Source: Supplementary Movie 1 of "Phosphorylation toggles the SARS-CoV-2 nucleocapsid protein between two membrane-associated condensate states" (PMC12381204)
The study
The authors work in a cell-free system with the SARS-CoV-2 nucleocapsid protein (N), unmodified or phosphorylated in vitro. Mixed with viral RNA it forms protein- and RNA-rich droplets (condensates). They test how these meet model membranes, giant unilamellar vesicles (GUVs) with an ER-like lipid mix, with or without fragments of viral membrane proteins on the surface.

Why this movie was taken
It is the condition with unmodified N (40 µM) plus RNA (300 nM; first 1000 bases of the viral genome) and GUVs carrying no membrane protein fragment. Optical tweezers hold several condensates around a GUV at the centre of the field; they are used to bring a condensate to the GUV surface and then try to pull it away. Single-panel widefield, greyscale; it looks like transmitted light, with no fluorescent marker evident. 2 frames per second, 36 frames; printed clock 00:00 to 00:17 (read as min:s). Scale bar 10 µm.

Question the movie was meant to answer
What happens, if anything, to the condensate and the GUV when they are brought into contact and the condensate is then pulled?

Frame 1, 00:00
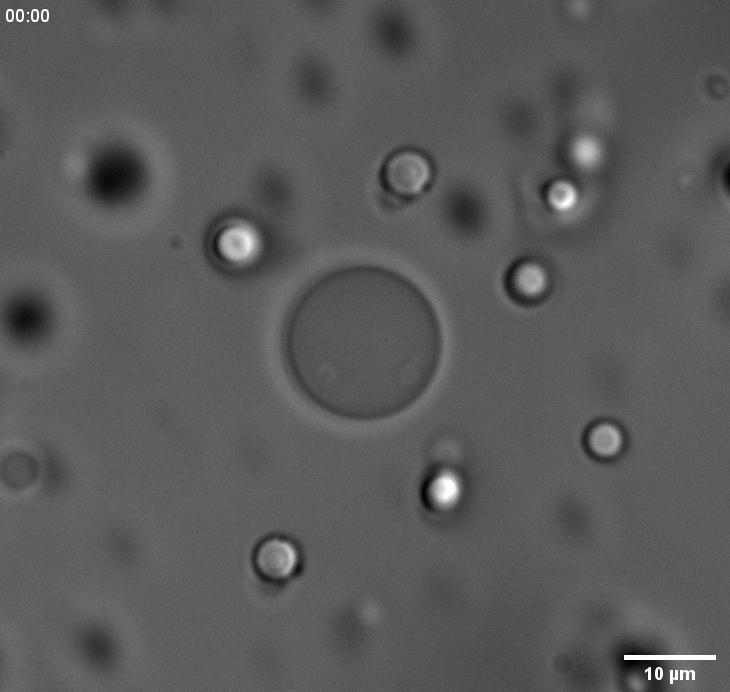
The SARS-CoV-2 nucleocapsid protein, N, packages the viral genome. Its folded domains bind RNA and pair with other N molecules, and its flexible, positively charged segments add many weak contacts, so N and RNA together separate into dense droplets. In infected cells, N with its RNA must reach ER-derived membranes where virions bud, and the viral membrane protein M is known to recruit it there. This GUV has only an ER-like bilayer with no viral fragment, so the experiment asks whether unmodified N-RNA condensates can stick to, or wet, the lipids by themselves. Charge attraction between basic N and any acidic lipids is one possible route. Pulling afterwards will distinguish mere touching from adhesion.

At this moment the two partners are still separate. The GUV, about 17 µm across, is round and smooth-edged, so its membrane shows no local pulling or bending. Around it sit near-spherical condensates of roughly 3–5 µm, their rounded shape consistent with surface tension acting on a liquid-like material, though shape alone cannot show how fluid they are. They stand out because dense protein and RNA refract light more than the buffer, with brightness also depending on focal height. Clear buffer separates every in-focus condensate from the GUV, giving a no-contact baseline.

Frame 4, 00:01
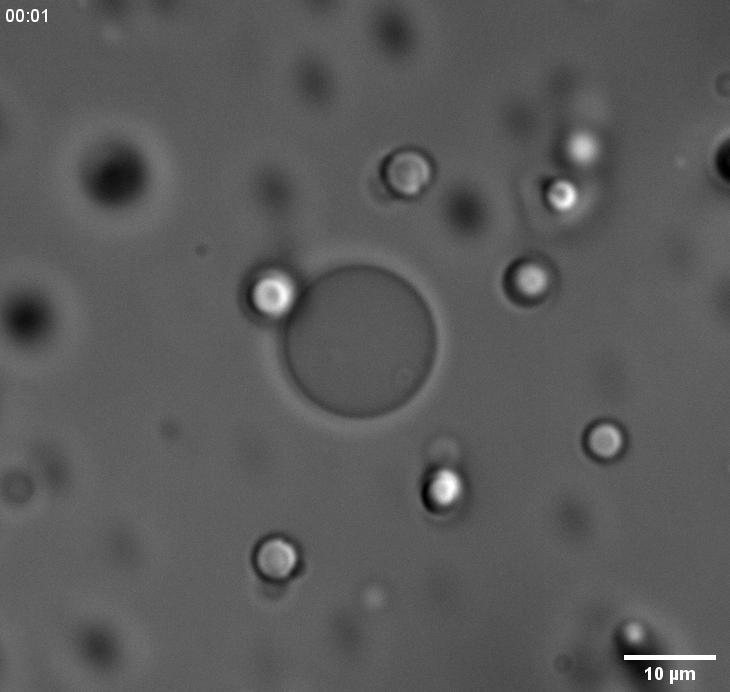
A trapped N-RNA condensate has been brought up to the GUV's surface, so protein and RNA now meet the bare ER-like bilayer. The tweezers, rather than any recruitment by the membrane, most likely drove this approach: the condensate crossed about 7 µm, mostly within the last second, while the GUV stayed almost still until the gap closed, arguing against a general flow. The other in-focus condensates also held their places to about 0.1 µm, as separately trapped droplets would.

By 00:01 the condensate's dark rim meets the GUV edge and the clear buffer gap has closed, though overlapping optical halos could hide a thin layer of buffer. As the gap closed, the GUV shifted roughly half a micrometre toward the condensate instead of being pushed away. This could be an early sign of attraction, but trap forces or drift of the vesicle could do the same. The condensate stays round, with no visible spreading, and the membrane shows no clear dent or wrapping. So contact is likely, while adhesion remains untested until the pull.

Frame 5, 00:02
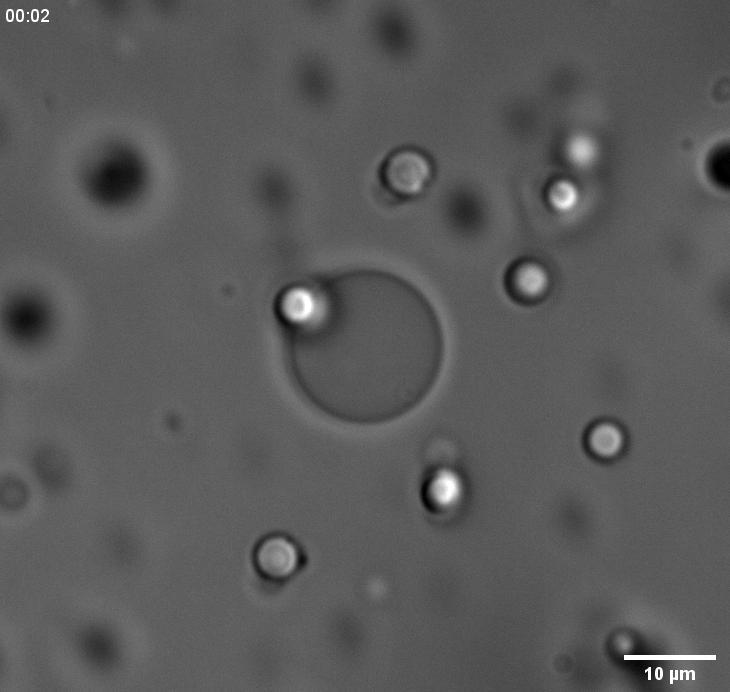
The tweezers have driven the N-RNA condensate further into the GUV, so protein and RNA now press on the bare bilayer instead of just meeting it. The condensate advanced about 3 µm and its centre now lies almost on the GUV outline, while the GUV retreated by under 1 µm in roughly the same direction. Small free particles moved in mixed directions, so this fits a push transmitted through contact rather than a shared flow, and it weakens the attraction reading of the earlier small shift.

Since the GUV yielded less than the condensate advanced, the membrane probably either dented around it or let it slide above or below the equator; a single projected view cannot separate these. The condensate's bright image has gained a blurred extension toward the GUV interior, and the outline looks disturbed beside it. Early wetting could do this, but so could refraction and defocus where the two overlap. The rest of the GUV stays round and the same size, so its bilayer appears intact. Adhesion is still untested until the pull.

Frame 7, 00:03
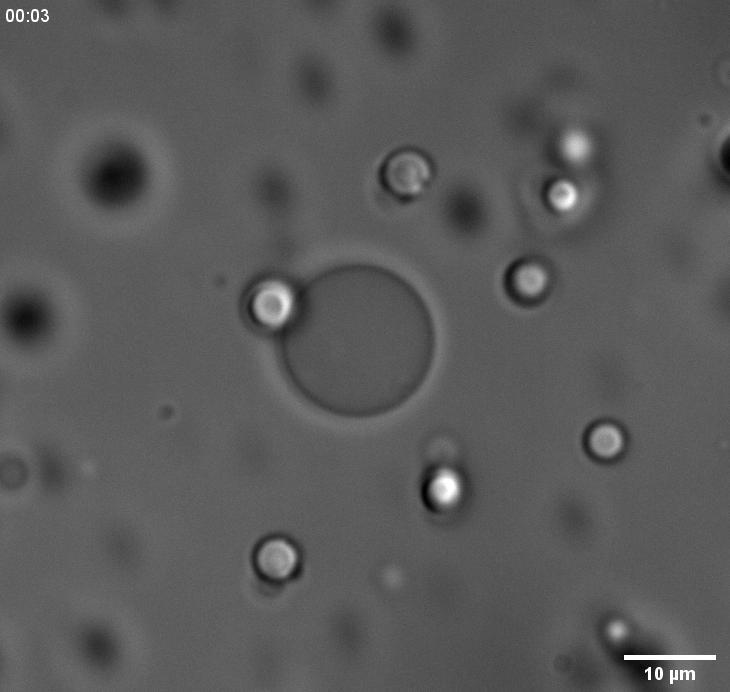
The tweezers have probably begun the pull. After staying nearly still, the N-RNA condensate retreated about 3 µm in the last half second, and the GUV followed by about 1.5 µm, reversing its earlier retreat. The two still touch or overlap in projection, with no clear buffer between them. This is the first hint that unmodified N-RNA sticks to bare lipid, perhaps because basic N contacts acidic or zwitterionic headgroups.

The hint is weak. A dented membrane springing back, or liquid dragged by the moving condensate, could also carry the vesicle. Some small free particles nearby moved partly the same way, though others did not.

The blurred extension has disappeared, so it was more likely optical overlap than lasting wetting. The condensate stays round, and the GUV shows no drawn-out tube and keeps its size, so any bond has not visibly deformed either partner.

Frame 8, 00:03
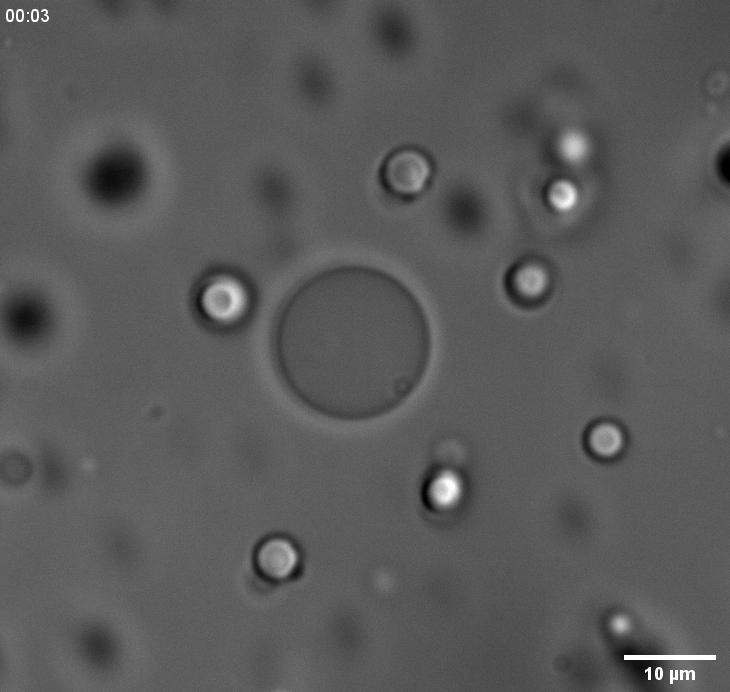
The unmodified N-RNA condensate has come off the bare ER-like bilayer, so any adhesion formed during roughly two seconds of contact was too weak to resist the tweezers. In half a second the condensate retreated about 5 µm, while the GUV shifted only about 0.5 µm, and roughly 3 µm of clear buffer now separates them. The GUV's following motion that I read as a first hint of sticking was therefore more likely drag or recoil, though bonds that broke on release remain possible.

The membrane is smooth and round again at the former contact site, with unchanged size, and the condensate has kept its shape with no material visibly left behind. That fits weak N-lipid attraction losing to the cost of spreading and bending membrane, probably because no M fragment is present to bind N. A nanometre-thin lipid tether could escape detection here. Longer contact might still allow adhesion, since N-RNA droplets made in vitro can be viscous and exchange protein slowly (PMC7820290), so they might wet a surface slowly.

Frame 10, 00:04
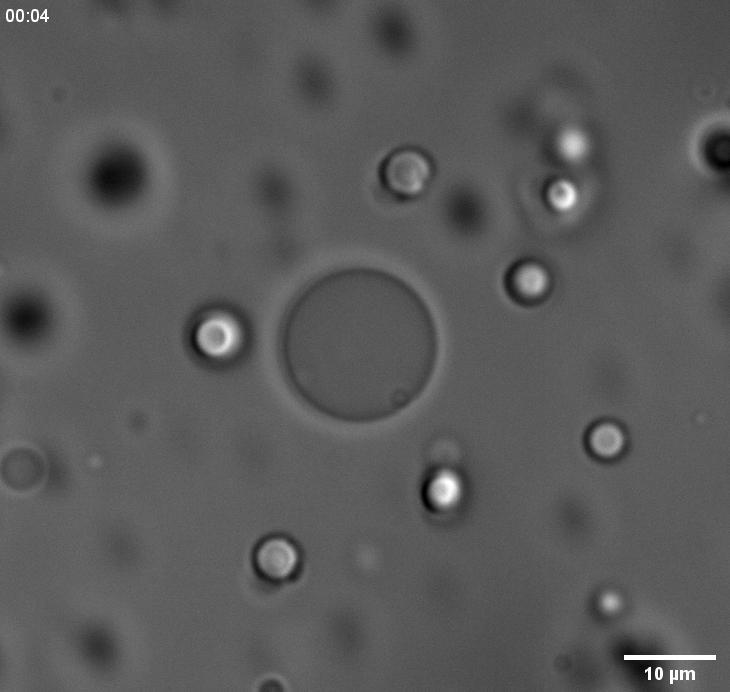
The N-RNA condensate and the bare ER-like GUV now behave as separate bodies, strengthening the reading that contact left no lasting bond. The condensate first retreated another 2 µm or so. It then swung about 3.5 µm partly around the GUV and back toward it, ending with roughly 4 µm of clear buffer between them. The tweezers most likely steered this path, perhaps setting up another contact, since the neighbouring in-focus condensates barely moved.

Meanwhile the GUV moved by just under 1 µm, away from the condensate and back toward the place it held before contact. Something may be holding it softly, such as stray trap light. This weakens the hidden-tether possibility I raised earlier: a membrane tube typically pulls with several piconewtons, enough to drag a free vesicle of this size quickly toward the condensate, although a firmly held GUV would resist. Both partners stay round and keep their size, so this first encounter has probably left the bilayer and the protein-RNA network unchanged.

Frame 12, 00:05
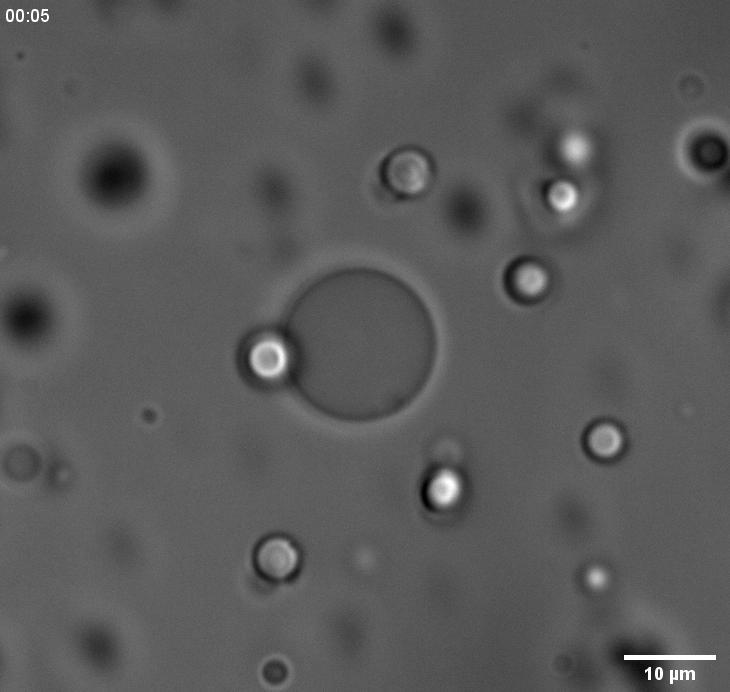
The tweezers have most likely brought the same unmodified N-RNA condensate back to the bare ER-like bilayer, giving weak N-lipid contacts a second chance to form. The condensate moved only about 1 µm in the first half second, then nearly 5 µm in the next, and its dark rim now overlaps the GUV edge with no clear buffer gap. Real contact is likely, though refraction at the overlap could hide a thin layer of buffer.

The GUV barely moved during this approach, so this time the bilayer shows neither a pull toward the condensate nor a push away. That further weakens attraction as the cause of its small shift at the first encounter. Small free particles jittered by 1–3 µm meanwhile, in mixed directions, as thermal motion would make them; a vesicle this large should jitter far less. Its stillness therefore does not show that it is firmly held, though its return after the first contact suggests a soft hold.

The condensate stays round without spreading, and the darkened rim at contact cannot distinguish slight wetting or denting from optical overlap. The next pull must test adhesion.

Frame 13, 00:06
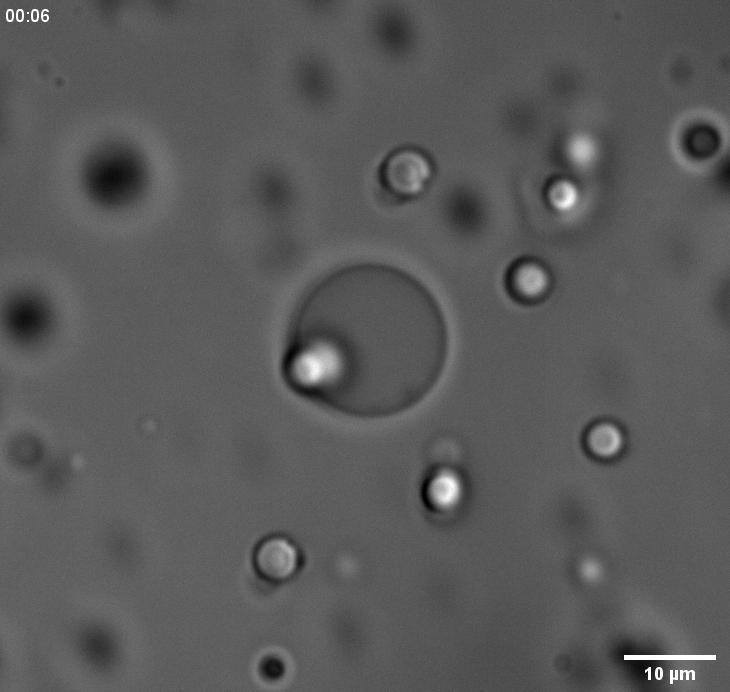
The tweezers are now driving the unmodified N-RNA condensate into deeper overlap with the GUV than at the first encounter. By 00:06 it has advanced roughly 4 µm, putting its centre just inside the vesicle outline, while the GUV moved a little over 1 µm the same general way. Small free particles went in mixed directions, so this fits a push transmitted through contact, and shows that any hold on the GUV is soft.

At the contact the GUV outline tapers almost straight into the condensate's outer edge, giving a teardrop shape. Bilayer partly drawn around the droplet could do this, through weak N-lipid wetting or simple dragging. So could the condensate's dark rim overlapping the membrane above or below the equator, and the unchanged, circular outline everywhere else favours that. The blurred bright extension has returned; as it vanished after the first push, it probably again reflects refraction through overlap. The bilayer shows no sign of rupture, and only withdrawal can tell adhesion from compression.

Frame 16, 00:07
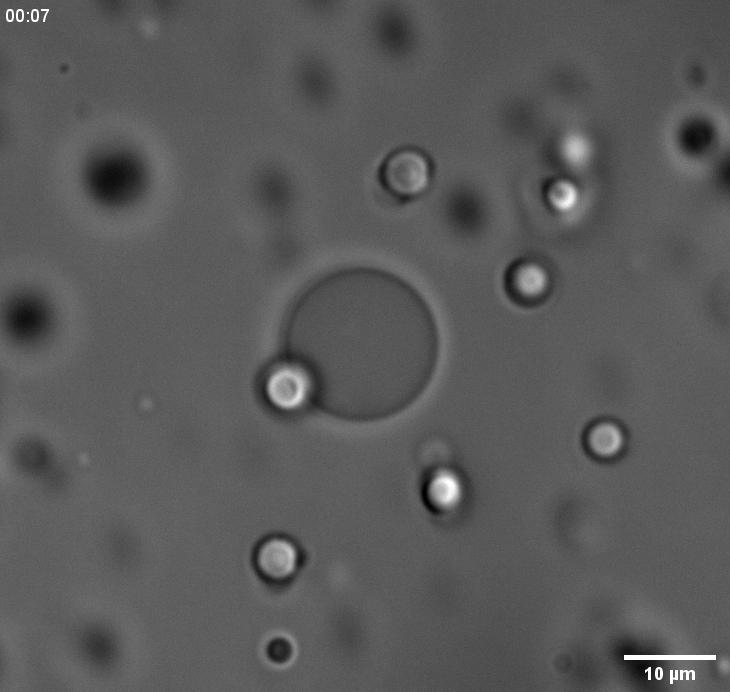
The unmodified N-RNA condensate went deeper before it came back out, and the tweezers now appear to have begun the second withdrawal. Within 00:06 its image moved about 2 µm further in, until the whole droplet lay within the vesicle outline, yet the GUV did not move and kept its round outline and size. A push that deep should have shifted or dented the vesicle, so the droplet most likely slid above or below the bilayer's equator. It then retreated about 1.5 µm, and nearly 4 µm in the last half second. Its centre is now about 1 µm outside the vesicle outline, though its edge still overlaps the bilayer.

The GUV followed by about 1 µm. Weak N-lipid adhesion could pull it, but so could liquid dragged by the condensate or a soft hold returning the GUV toward its place; similar following at the first encounter ended in clean separation.

The teardrop shape and blurred extension have gone, so neither was lasting wetting, and the condensate's image has changed from a blurred glare to a crisp ring. Both partners remain round, with no visible tube or spreading; release has yet to be shown.

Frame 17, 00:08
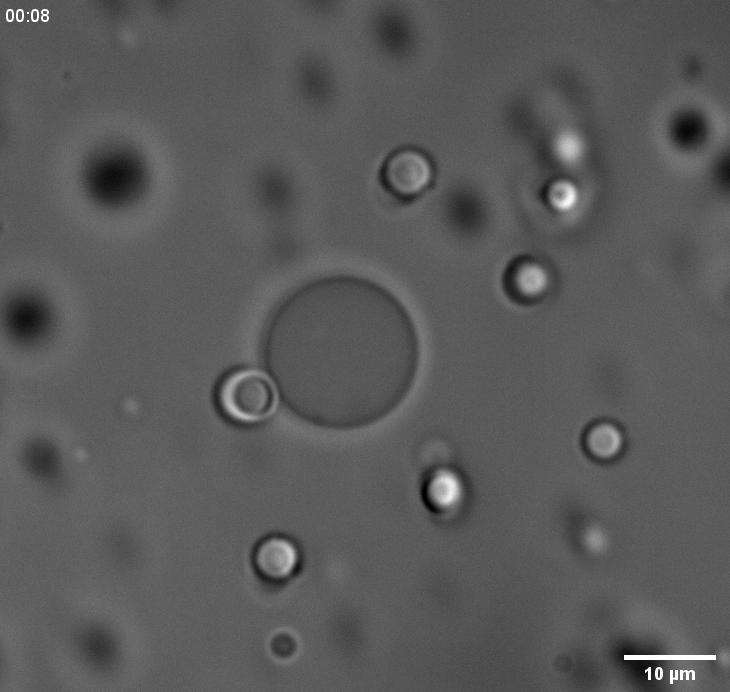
The second pull continues, and the unmodified N-RNA condensate has slid out of its overlap with the GUV until the two now meet edge to edge. The condensate retreated about 4.5 µm and the GUV followed by roughly 2.4 µm, further than in any step of the first withdrawal, so weak N-lipid adhesion stays possible. Elastic recoil becomes a poorer explanation, because the bilayer kept moving as its overlap with the condensate ran out, and it was carried beyond the place it held before the push.

Liquid drag is still a strong rival, since a droplet moving this fast beside a vesicle should carry the intervening liquid with it. Liquid slow to refill the narrowing contact could also hold the pair together briefly. Small free particles moved in mixed directions, which rules out a shared flow but not this local one.

The bilayer is round and smooth at the contact, with no tube or neck. The condensate's lopsided ring might suggest wrapping, but a shift in height or focus as the trap drags it is more likely. Without a clear buffer gap, release is not yet shown.

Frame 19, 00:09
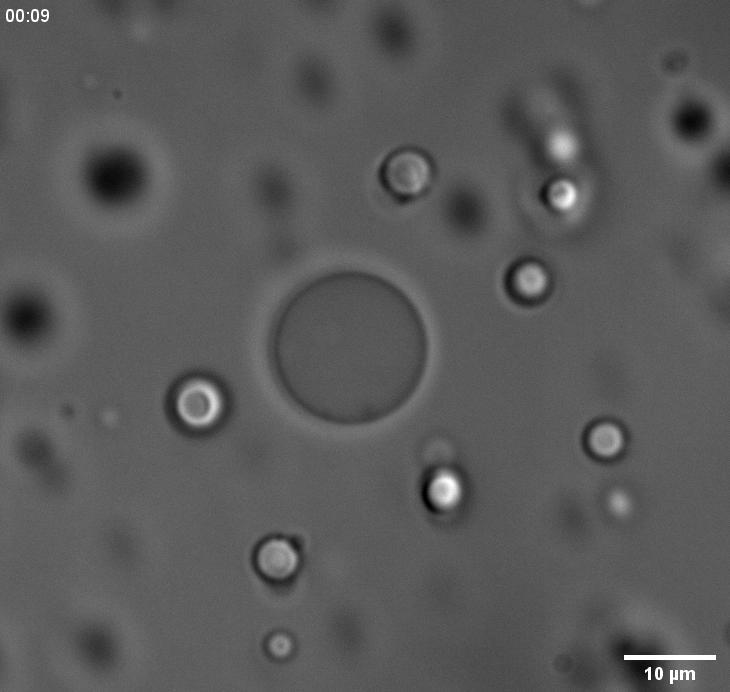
The unmodified N-RNA condensate has separated from the bare ER-like bilayer a second time, so deeper overlap and roughly three seconds of contact still formed no bond able to resist the tweezers. The condensate retreated about 3–3.5 µm in the first half second, opening clear buffer, then about 2 µm more, leaving a gap of roughly 6 µm.

The GUV stopped following once contact ended and moved about 1 µm the opposite way, back toward the place it held before the push, as it did after the first release. A soft hold on the vesicle would explain this better than drift. Its earlier following was probably drag, or suction from liquid refilling the narrow contact, though brief, weak N-lipid adhesion remains possible. A hidden lipid tether is also less likely, since piconewtons of pull should overcome so soft a hold.

The membrane is round and smooth at the former contact, and the condensate shows no visible loss of material. Its ring is now more even, favouring height or focus over wrapping. Two clean releases suggest that lipids alone hold unmodified N-RNA poorly; the role of M needs the companion condition.

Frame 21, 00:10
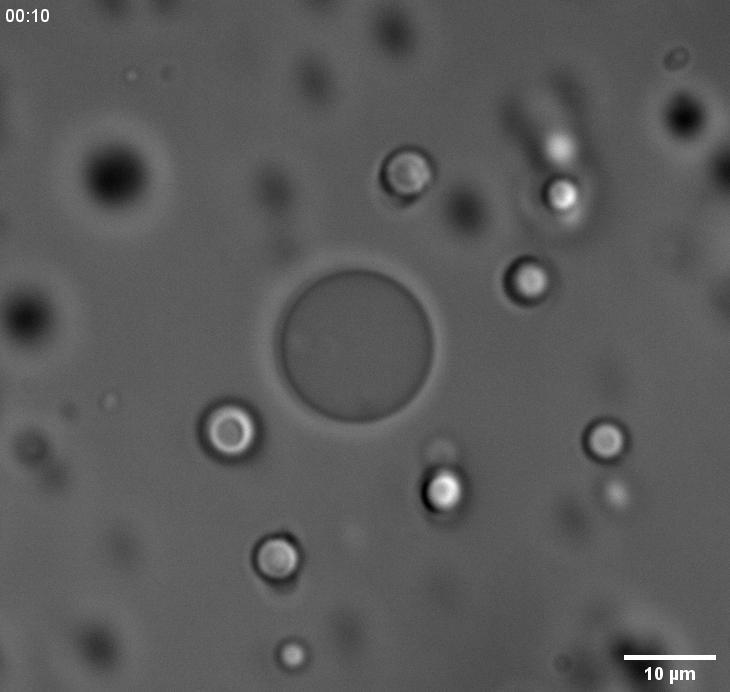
The unmodified N-RNA condensate and the bare ER-like GUV remain unbound after their second separation, and the tweezers are probably steering the condensate toward another approach. The condensate moved about 1.4 µm, then faster by about 3 µm, on a path partly around the GUV that narrowed the clear buffer from roughly 6 to 5 µm. The trapped neighbours stayed nearly still.

The GUV moved about 0.7 µm, mostly in the first half second, and has now come back to within about 0.3 µm of where it sat just before the second push. It did not turn to follow the condensate's new path. A slowing return to the same place suggests a soft restoring force on the vesicle rather than drift, and shows that the second contact left it free to go back. A lipid tether should instead draw the pair together, so this agrees with a clean release, although a very weak pull could hide within it.

The bilayer remains round and smooth. The condensate keeps its even ring well away from the membrane, which further favours height or focus over wrapping by the GUV, though a thin coat of picked-up lipid would be invisible here.

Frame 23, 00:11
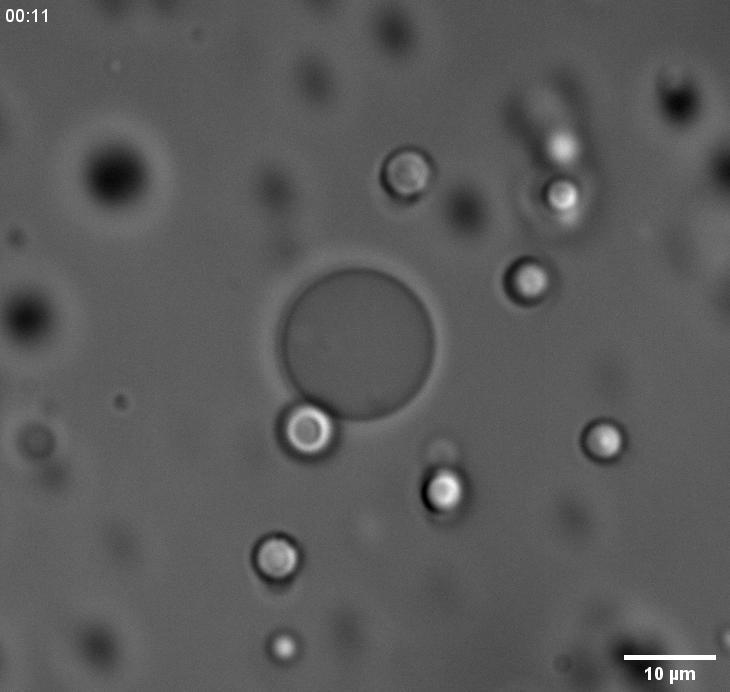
The tweezers have most likely brought the unmodified N-RNA condensate to the bare ER-like bilayer for a third contact. The condensate travelled about 8 µm at a steady pace, still separated by 2–3 µm of buffer halfway through, and its dark rim now meets the GUV edge. Its path was oblique, so it arrived more along the membrane than straight into it.

The GUV shifted only about 0.3 µm, no more than drift, and did not jump toward the arriving droplet. That gives no sign of long-range attraction, though N-lipid bonds would act only at nanometre range. The condensate stays round, and the dark band at the contact is probably optical overlap rather than wetting, so adhesion again awaits withdrawal.

Elsewhere, a small out-of-focus body approached a trapped neighbour and is no longer seen separately, while that condensate's brightness became lopsided. The trap may have captured a smaller droplet; its overlap or fusion with the condensate cannot be distinguished here.

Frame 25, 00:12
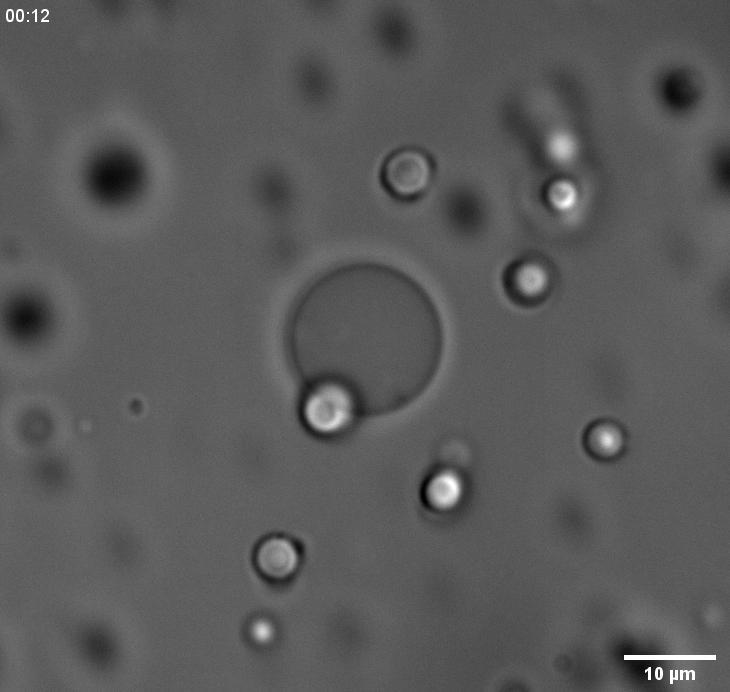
The tweezers are pressing the unmodified N-RNA condensate into the bare ER-like GUV a third time, turning the edge contact into overlap. The condensate advanced about 3 µm at a fairly steady pace, and its centre now lies almost on the vesicle outline. The GUV retreated roughly 1 µm in a similar direction, mostly in the last half second as the overlap deepened. Free particles moved in mixed directions, so a push through contact, directly or via a thin liquid film, explains this better than a shared flow.

Since the GUV yielded less than the condensate advanced, the droplet has again either dented the bilayer or slipped partly above or below its equator. The condensate's crisp ring has become a blurred glare toward the GUV, and the membrane outline runs nearly straight into its outer edge. Both signs vanished on the second withdrawal, so they are probably overlap optics or reversible deformation, not wetting. The GUV keeps its size, with no sign of rupture; adhesion still awaits the pull.

